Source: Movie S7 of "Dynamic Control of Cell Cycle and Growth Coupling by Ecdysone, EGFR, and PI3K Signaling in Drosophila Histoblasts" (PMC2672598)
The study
The authors combine genetic clones with live confocal imaging in Drosophila pupae to ask how growth and division are controlled in histoblasts, the abdominal precursor cells that lie in small nests among larval epidermal cells (LECs) and form the adult abdominal epidermis.

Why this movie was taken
It tests the role of PI3K signalling early in metamorphosis. FLP-OUT clones expressing UAS-PTEN (a lipid phosphatase that antagonises PI3K) were induced by heat shock in an early third-instar larva. GFP (green) marks the clone cells; arrows in the first frame point to two of them. Ubiquitous His2-YFP, shown in red, labels all nuclei; nuclei carrying both signals can look yellow. Green is also seen outside the arrowed cells; the caption does not identify those cells. Single panel, anterior dorsal nest, about 1–8 h after puparium formation in the caption (the matching figure gives 0 h for its start). The printed clock runs from 0 to 335 min; frames appear to be about 5 min apart (inferred from the frame count). No scale bar.

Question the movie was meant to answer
How do PTEN-expressing histoblasts behave during this period, in the number and timing of any divisions, compared with histoblasts without PTEN expression?

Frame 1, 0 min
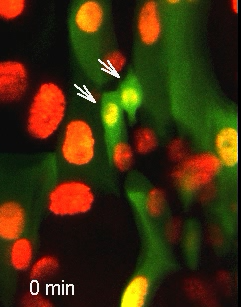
This is the dorsal abdominal epidermis at the start of metamorphosis, where two cell populations share one sheet. LECs, which have served the larva, are polyploid, and the large, intensely His2-labelled nuclei are theirs. Histoblasts are diploid, and the cluster of smaller nuclei among the LECs is their nest. From other work, histoblasts grow through larval life without dividing, arrested in G2; at pupariation ecdysone induces the Cdc25 phosphatase String, releasing rapid divisions with little growth between them. Those divisions probably spend reserves built up earlier.

PTEN removes the phosphate that PI3K adds to make PIP3, damping insulin-dependent growth. Because the clones were induced in early third instar, PTEN has probably restrained growth well before this movie. The test is whether such cells still divide on time and as often as their neighbours.

Now the nest appears to be in interphase: the two arrowed clone cells have intact, rounded nuclei, and no clear mitotic figure is visible. Their nuclei look smaller than nearby histoblast nuclei lacking strong GFP, as reduced growth would predict, though focal depth could contribute. Several large-nucleus cells also carry GFP; they are probably LECs in which the FLP-OUT cassette also recombined, so GFP alone does not identify histoblasts.

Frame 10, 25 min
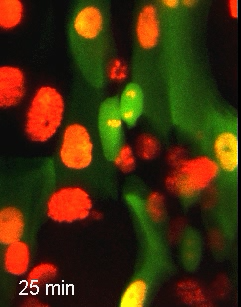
The PTEN-expressing histoblasts are entering mitosis, so reduced PI3K signalling has not kept them from leaving G2. The arrowed cell nearer the unlabelled nucleus above goes first: its chromatin already forms a metaphase plate at 15 min, and by 25 min sister chromatids have separated to opposite ends. Its partner runs about 10 min behind, condensed at 20 min and at metaphase now. A fainter GFP-positive histoblast deeper in the nest keeps pace with the leader, with a plate at 15-20 min and two chromatin masses at 25. If it too expresses PTEN, early entry is not peculiar to the arrowed corner of the nest. The leading cell loses its tapered outline as it rounds, and GFP spreads evenly through it, as expected once the nuclear envelope opens.

Histoblasts without strong GFP are at most beginning: the nucleus above the pair has become clumped, consistent with prophase. PTEN cells are therefore not late here, probably because String-Cdk1 activation does not require full growth. LECs stay in interphase. No daughter cell is clearly separate yet, and later division counts remain open.

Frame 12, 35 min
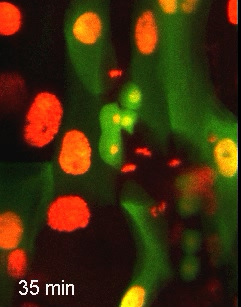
The first wave of division now sweeps the whole nest, with the PTEN-expressing histoblasts slightly ahead. The leading arrowed cell has cleaved into two daughters by 30 min; by 35 min their chromatin is less compact and GFP is again concentrated over it, suggesting that nuclear envelopes have reformed and import has resumed. Its partner holds its metaphase plate at 30 min, then at 35 min has widely separated chromatids and a furrow pinching its middle, so it lags by about 10 min. The fainter GFP-positive histoblast deeper in the nest has also produced two rounded daughters.

Histoblasts without strong GFP follow closely: the one above the pair forms a plate by 30 min, three below it by 35 min, and another is still condensing or aligning. This near-synchrony fits a shared trigger, probably ecdysone-driven String. PTEN has therefore blocked neither mitosis nor cytokinesis; the daughters simply partition an already small mother cell. LECs remain undivided.

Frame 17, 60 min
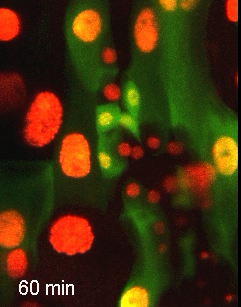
The nest is finishing its first division round: the clone has completed it, and a few neighbours at the edge have not. The second arrowed PTEN cell has cleaved by 40 min, giving four daughters. Its lower daughter then loses its rounded shape and spreads beside unlabelled neighbours as cortical tension relaxes and adhesions probably reform.

Unlabelled histoblasts follow one after another: the cell above the pair splits its chromatids by 40 min, two of those below by 45, the third and another beneath it by 50, and one deeper by 55. At 60 min a cell toward the far edge appears to have just separated, while the chromatin of another at the very edge is still compact. Onset of chromatid separation thus already spans about 35 min across the nest, with PTEN cells at the front, so they are on time for this round.

Most daughters now have round, decondensed nuclei, and those of the PTEN cells are about the size of their neighbours', which have had less time to swell. In other work, histoblasts divide at first on Cyclin E stored during larval growth (PMC8967408), probably entering S phase without a G1; His2 cannot show this here. Whether small PTEN cells can sustain further rounds is the next test. LECs remain undivided.

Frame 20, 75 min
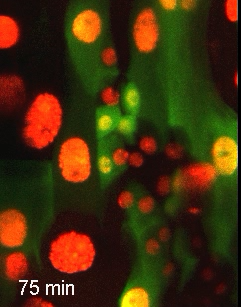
The nest is now mostly in interphase between division rounds. The four PTEN-expressing daughters remain undivided, 35 to 45 minutes after their mothers cleaved. Their neighbours without strong GFP are still rebuilding nuclei: these swell and their His2 signal grows more diffuse as chromatin decondenses and import resumes. The cell at the very edge that was still condensed at 60 min separates its chromatids by 65 and has two nuclei by 70, so unlabelled cells trail the clone by up to about half an hour.

The PTEN nuclei swell more slowly. They were as wide as their neighbours' at 60 min but are slightly narrower by 75, although they finished mitosis first. This fits a limited nuclear and cytoplasmic supply, though the difference is still small. The lower PTEN daughter continues to flatten, becoming more tapered against its neighbours.

One small, compact His2 body beside the blurred large nucleus has brightened by 75 min. It could be a late histoblast's metaphase plate, but one focal plane cannot exclude condensed debris. If it is a plate, the first round is not quite over. S phase is probably under way in the interphase daughters, though His2 cannot report it.

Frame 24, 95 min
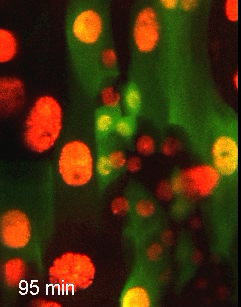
The nest is now fully between rounds, and PTEN-expressing and neighbouring histoblasts pause alike. All four PTEN daughters remain undivided about 55-65 minutes after their mothers cleaved, and no second-round mitosis is visible in either genotype, so this pause is not specific to reduced PI3K signalling. The gap probably covers S phase and the build-up of String for the next entry.

The compact His2 body was probably a late metaphase plate: it persists as a bar at 80 min, vanishes by 85, and a faint rounded nucleus then lies just below. The second daughter is not identifiable, perhaps hidden beneath the LEC nucleus, so this division is likely rather than proven.

Several neighbour nuclei have enlarged and their daughters drifted slightly apart, while PTEN nuclei stay small, so timing alone explains the difference less well. One polyploid LEC nucleus has moved well away from the nest while the nearby GFP-labelled LEC border barely shifts, perhaps repositioning inside its large cell.

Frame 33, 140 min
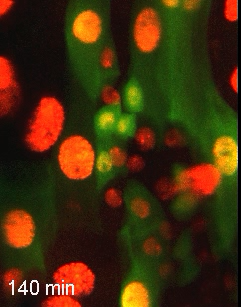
The nest stays in the gap between rounds: no histoblast of either genotype forms a plate or separates chromatids. The four PTEN-expressing daughters are now about 100-110 minutes past cleavage and still undivided, so their early lead in round one has not yet become an earlier second round. Because their neighbours wait too, this delay cannot be assigned to reduced PI3K signalling.

The PTEN daughters are not inert. Their nuclei look slightly larger than at 95 min, and the lowest shows a dark centre, probably a nucleolus. They remain smaller than many neighbours. DNA replication and continued import could swell a nucleus without much cell growth, though focal depth may contribute.

The upper unlabelled daughter beside the GFP-labelled LEC narrows and carries a bright His2 focus from about 120 min; this is probably clustered heterochromatin or early condensation, not a plate. The LEC nucleus that had been travelling away from the nest slows and stops by about 115-120 min, close to another large nucleus, and stays there without dividing.

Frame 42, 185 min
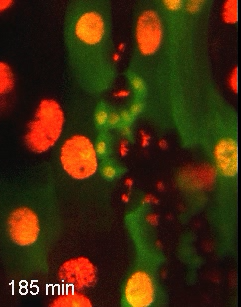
The nest enters its second division round, and the PTEN-expressing histoblasts lead again, completing it as most neighbours begin. The four daughters divide one after another: the right-hand cell of the central pair separates its chromatids by 155 min, the upper cell holds a plate then and is splitting by 160, the left cell aligns at 160, separates at 165 and has cleaved by 170, and the lowest holds a plate at 170 and has separated by 175. The two arrowed cells have thus become eight, with progressively smaller cells and nuclei, as expected when cleavage outpaces growth. The fainter GFP-positive cells deeper in the nest also round up at 160-170 min and cleave by 175-180.

Clear chromatin separation in unlabelled histoblasts appears only at 185 min, in the uppermost cell, one below the clone and a few others; the rest are condensed or at plates. PTEN's first-round lead therefore carries into an earlier second round, after a cycle of roughly 130-140 min. Because the fainter GFP-positive cells also go first, position beside the arrowed corner does not readily explain the order. Low PI3K signalling evidently does not slow this cycle. The lead may reflect earlier String activity or a shorter S phase in small cells, but His2 cannot distinguish these.

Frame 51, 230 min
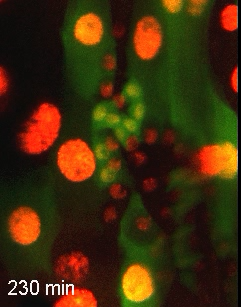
Most unlabelled histoblasts now complete their second round, so reduced PI3K signalling has changed cell size more clearly than division number. The cell just above the clone separates its chromatids by 190 min, and the plates beside the clone have become rounded daughter nuclei by 200. Two of these daughters settle among the PTEN cells.

The slowest mitosis is unusual. Two neighbouring nuclei, apparently sisters from the first round, condense by 185 min, come together, and by 205-210 min share one irregular, ring-like chromosome array. It splits into two masses at 215, and two decondensed nuclei are found by 230 where four might be expected. The sisters may have shared one cell after incomplete cytokinesis, or the cells may overlap with two daughters hidden in depth.

Visible separations in neighbours span about 185-215 min, against 155-175 for the clone. First-to-second-round intervals are about 130-140 min in PTEN cells and 140-150 in the neighbours that can be followed, so the lead is partly inherited from first entry and partly added by a slightly quicker cycle. Eight PTEN nuclei remain, decondensed and still small, with no third mitosis visible.

The lower product of the late mitosis indents the GFP-labelled LEC, which appears to curve around it, suggesting that divisions push histoblasts into pliable LEC territory.

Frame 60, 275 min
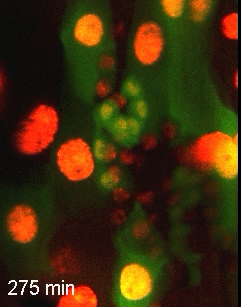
The nest is in its second interphase, and its cells are rearranging rather than multiplying. About eight PTEN-expressing histoblasts remain, now roughly 100-120 min past chromatid separation. With a first-to-second interval of 130-140 min, a third division is not yet overdue, so this pause says nothing against PTEN cells. Their neighbours show no plates or separating chromatids either.

Inside the clone, central PTEN cells pack into a tighter cluster, and by 270-275 min its lower edge changes from a tapered point to a rounded bulge. The unlabelled nucleus that bordered it moves away, and the one beneath nearly fades from focus. This fits local contact exchange, though premitotic rounding is possible. Several unlabelled nuclei become angular, perhaps from crowding or early condensation.

The LEC's indentation softens while the histoblast nucleus still overlaps it, so my pushing interpretation may partly reflect overlap in depth. One mottled LEC nucleus, the one that travelled earlier, continues a dimming that began near 200 min and is faint by 275, probably leaving the focal plane; fragmentation that would indicate death is not evident.

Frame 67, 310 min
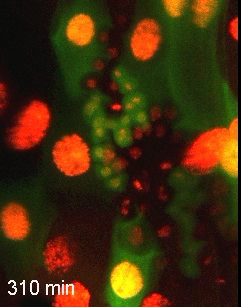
The nest enters its third division round, and PTEN-expressing histoblasts are still dividing on schedule. A central clone cell forms a plate at 280 min and separates its chromatids by 285, so the clone's bulge at 275 was at least partly premitotic rounding. The left cell follows by 290 and another central cell by 300. The lower pair are condensed or at plates at 300 and have cleaved by 305, and the upper cells separate by 310. About 15 very small PTEN nuclei now approach the sixteen expected from two founders.

Neighbours divide alongside them: those beside the clone condense by 290 and separate at 295-300, while others are at a plate or separating at 310. PTEN's lead has therefore narrowed to about 10 min at the front. Within the clone the order has reshuffled: daughters of the left cell divide again after about 120-125 min, those of the upper cell after 150, and those of the first cell to divide in round two only after 145 min or more. The neighbours that divide early probably need only 100-115 min, though individual lineages are hard to follow. Reduced PI3K signalling has not blocked a third round, consistent with division on stored reserves, but it no longer goes with the faster cycle.

The mottled LEC nucleus regains brightness, supporting focal drift over death.

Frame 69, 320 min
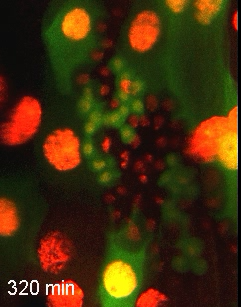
The PTEN-expressing histoblasts have left mitosis, while the unlabelled cells beside them finish the same third round. The last central clone cell has two separate daughters by 315 min. Across the clone, compact daughter chromatin relaxes and GFP again concentrates over small, rounded nuclei, suggesting that envelopes are re-forming. One nucleus in its lower arm stays elongated and two-lobed, perhaps a late division or two overlapping nuclei.

The unlabelled histoblast enclosed by the clone's upper part goes from plate at 310 min to separated chromatids at 315 and rounding daughters by 320. The two bordering the lower arm are later: their nuclei are large and still round at 315, and by 320 both have condensed chromatin that is still aligning. Neighbours' separations thus run from 295 to at least 315 min, against 285-315 for the clone: PTEN's lead has narrowed, but not vanished.

The fainter GFP-positive group deeper in the nest also becomes lobed, and its lowest rounded cell appears to have cleaved, later than the arrowed clone. A textured His2 body, wider than any clone nucleus, comes into view over the upper clone cells at 315 min; it is probably a nucleus at another depth, though a dying cell or debris is possible. LECs remain undivided.

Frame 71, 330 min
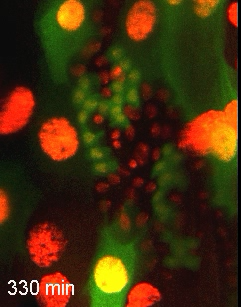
The PTEN-expressing histoblasts have now returned to interphase after three rounds. About sixteen small, rounded nuclei with concentrated GFP can be counted, matching eight descendants from each of the two founders. The two-lobed nucleus in the lower arm stays a single body, so it was more likely re-forming than dividing late. The fainter GFP-positive group also leaves mitosis: nuclei reappear in its upper part, while its lowest cells keep four blunt lobes and have not yet respread.

The slowest unlabelled neighbours finish later. The cell bordered by the clone still has compact chromatin at 325 min, and another below it forms a clear oblique plate then; by 330 both appear to have separated, so two of the close bright masses are probably daughters of different cells. Neighbours' separations now extend to about 330 min, against 285-315 for the clone.

The textured upper His2 body persists without separating, still wider than the nuclei around it, so a nucleus at another depth or a dying cell remains possible. LECs remain undivided.

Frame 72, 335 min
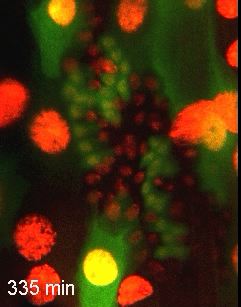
The nest is closing its third division round, with the last clear neighbours leaving mitosis. The unlabelled daughters bordered by the clone stay close together, and their compact chromatin dims and rounds into nuclei. The pair below does the same, supporting two separate divisions. Beside the fainter GFP-positive group, one dim unlabelled nucleus is replaced by two small compact bodies, possibly a still later separation, though the whole field shifts and focus changes. Clone nuclei also look softer, probably for that reason.

The PTEN-expressing cells show no new mitosis and no evident loss: two founders have made about sixteen descendants in three rounds. They entered the first two rounds slightly ahead and kept pace in the third while remaining very small. Reduced PI3K signalling thus limits size, presumably mostly before pupariation, without preventing these early divisions, which fits cleavage of stored material. Later, growth-dependent proliferation is not tested here. The textured upper His2 body remains unresolved, and LECs never divided.

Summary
Small diploid histoblasts, which will form the adult abdominal epidermis, multiply among large polyploid LECs. From other work, they grow through larval life, arrest in G2, and are released at pupariation by ecdysone-induced String (PMC4538364). They then make about three cleavage divisions without growing (PMC8967408). PTEN damps PI3K signalling and so probably limited growth before filming began.

The two arrowed PTEN founders start in interphase with nuclei about three quarters the area of their neighbours'. They divide at about 20–40 min, giving four daughters; most neighbours separate their chromatids between 40 and 60 min, the last near 65–85. After a shared pause, the four PTEN cells divide at 155–175 min, giving eight, and neighbours follow at 185–215 min. In the third round PTEN cells separate at 285–315 min and neighbours from 295 to about 330 min. By 335 min about sixteen very small PTEN nuclei remain. Nuclei of both genotypes shrink with successive rounds, and the clone's cells become smaller while the area it covers changes little, consistent with cleavage without much growth. No LEC is seen dividing.

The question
The PTEN-expressing histoblasts complete three rounds, as their neighbours appear to, without delay. They lead by about 15 min in the first round, about 30 in the second and about 10 in the third. Their intervals are about 130–140 min and then 120–160 min; followed neighbours take about 140–150 and then probably 100–135. The movie answers clearly that these founders divide three times (20–40, 155–175 and 285–315 min; counts at 60, 185 and 310–335 min). It answers the comparison partly: two founders in one nest, imperfect neighbour tracking, and no readout of PI3K activity. The nuclear size difference is modest after the first division, neighbours' cell outlines are not visible, and the late count is approximate because nuclei crowd and focus drifts. Later, growth-dependent proliferation is not tested.

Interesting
1. PTEN cells enter the first two rounds ahead of most neighbours. Reduced growth might advance G2 exit, or position in the nest might set the order. Fainter GFP-positive cells elsewhere in this nest also go early, which favours genotype if they express PTEN. But order varies without it: in Movie S1 a GFP-only cell reaches metaphase at 70 min, after most neighbours, and in Movie S5 a dp110 mutant cell keeps step with its neighbours. The lead is clear here, its cause uncertain. Timing many PTEN and GFP-only clones at matched positions, with a String reporter, would test this.

2. Unlabelled histoblasts come to lie among PTEN descendants, notably at 310 min. Division and neighbour exchange could mix lineages, or cells could overlap in depth. I am moderately confident of the mixing, not of its mechanism. A junction marker and z-stacks would distinguish these, and GFP-only clones would show whether PTEN matters.

3. One LEC nucleus travels nearly two of its own diameters, mostly between 30 and 95 min, and stops by about 120 min, while a nearby labelled LEC border barely moves. The nucleus may be transported inside its large cell, though its own border is not visible. The movement is clear, but transport is a guess. Membrane and microtubule markers, with microtubule or LINC-complex disruption, would test it.

